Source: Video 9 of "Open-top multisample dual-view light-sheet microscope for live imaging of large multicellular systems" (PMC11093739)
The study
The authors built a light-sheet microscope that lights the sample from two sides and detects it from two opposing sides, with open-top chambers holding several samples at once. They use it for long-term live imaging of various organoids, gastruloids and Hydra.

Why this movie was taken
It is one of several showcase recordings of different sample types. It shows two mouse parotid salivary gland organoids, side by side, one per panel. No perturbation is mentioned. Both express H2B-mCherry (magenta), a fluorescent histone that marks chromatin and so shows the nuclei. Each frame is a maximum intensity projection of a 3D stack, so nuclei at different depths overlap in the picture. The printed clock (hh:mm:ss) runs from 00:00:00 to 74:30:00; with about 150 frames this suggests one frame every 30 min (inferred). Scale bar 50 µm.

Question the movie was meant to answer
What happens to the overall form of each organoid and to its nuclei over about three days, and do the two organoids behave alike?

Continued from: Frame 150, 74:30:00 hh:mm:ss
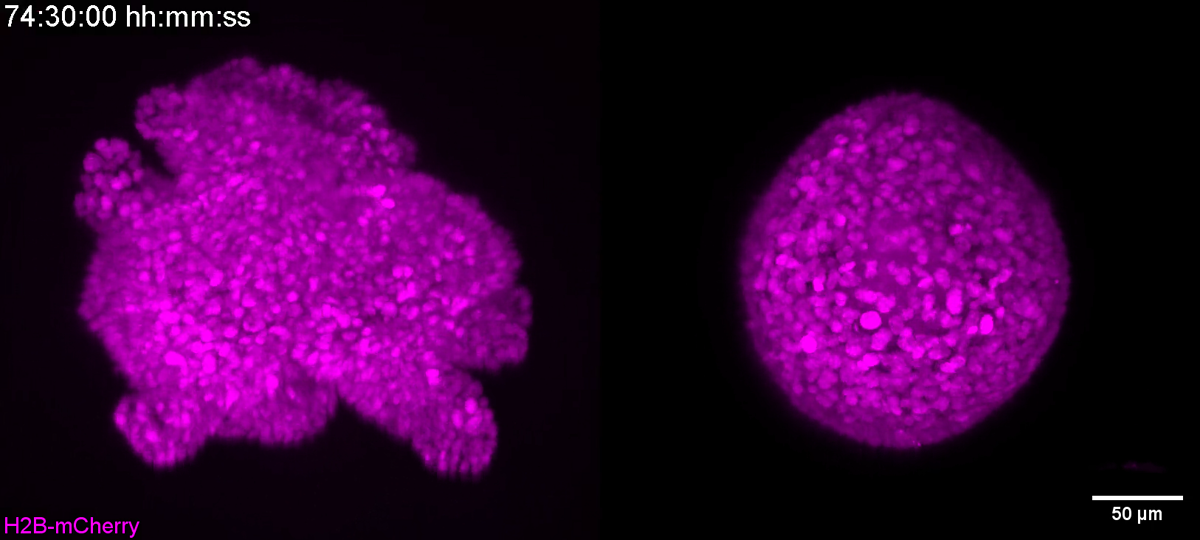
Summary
Salivary gland organoids take their form from proliferation, adhesion, matrix resistance, contractility and possibly luminal fluid; H2B-mCherry reports only nuclei and chromatin. Both organoids begin as compact clusters, about 60 µm (left) and 65 by 75 µm (right), and grow while rounded until about 10 h. Paired chromatin bars and probable metaphase plates show that division contributes. Inside, nuclei at first rearrange or turn so much that few can be followed between frames; by 40-50 h they largely hold their places in both.

The left epithelium becomes angular from about 11:00, holds a cleft by 19:00 and has a second indentation by 38:00. Its lobes grow outward while its waist stays near 75-95 µm until about 40 h, so outgrowth around a restrained base fits better than deep infolding. New knobs and finger-like buds follow from 46:00, and by 74:30 it spans about 250 by 233 µm.

The right organoid expands as one smooth body to about 156 µm at 40:30 and 181 µm at 60:00, then nearly stops. Both organoids expand together by about 2.5% between 68:30 and 69:30, probably from a shared change in medium or imaging; the right then narrows again and ends at about 182 by 197 µm.

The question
The movie answers clearly for overall form: both organoids enlarge, but they do not behave alike. Frames at 00:00 show two similar compact clusters; 28:30 shows a cleft only on the left; 40:30, 60:00 and 74:30 show progressive branching there against a single rounded body on the right. Both forms are known for this tissue: cultures of salivary stem cells yield round spheres as well as branched, lobular organoids, and mouse parotid cells can form lobules (PMC7818507).

It answers only partly for nuclei. They multiply and stay in coherent tissue in both: the spacing of visible nuclei changes little while the surfaces enlarge severalfold, and mitotic figures appear at 09:30, 19:00 and 38:30. Nuclear movement falls in both, so here the organoids do behave alike. Overlap in projection, a lasting brightness step at 41:00 and 30-min sampling prevent reliable division rates, death rates or lumen detection. With one organoid of each form, the movie cannot say how common either is or why they differ.

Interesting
1. Similar clusters choose different forms, starting at 11-19 h. Founder-cell identity, local matrix or luminal pressure could decide this. The divergence is certain; its cause is unknown. Many clonal organoids could be tracked in uniform gels, then stained for ductal, acinar and myoepithelial markers.

2. Rim nuclei in the left lobes look narrow and perpendicular to the surface, while central nuclei look larger and rounder (clear by 50:30). Tips may hold taller, crowded or more proliferative cells. Confidence is moderate, because viewing angle affects nuclear shape. Membrane labelling, 3D segmentation and EdU pulses would test this. In embryonic submandibular glands, cleft progression needs ROCK-driven myosin contractility (PMC3836695), so blocking ROCK or myosin here could test whether contractility restrains the clefts.

3. Large bright nuclei persist for many hours in both organoids, most strikingly in the right, whose growth slows after 50 h. They could be polyploid, high-expressing or dying cells, and the slowdown could reflect cell-cycle exit, reduced fluid entry or matrix resistance. Persistence is fairly secure; any link is speculative. DNA-content measurement, FUCCI and caspase reporters, plus lumen imaging with swelling inhibitors, would separate these.

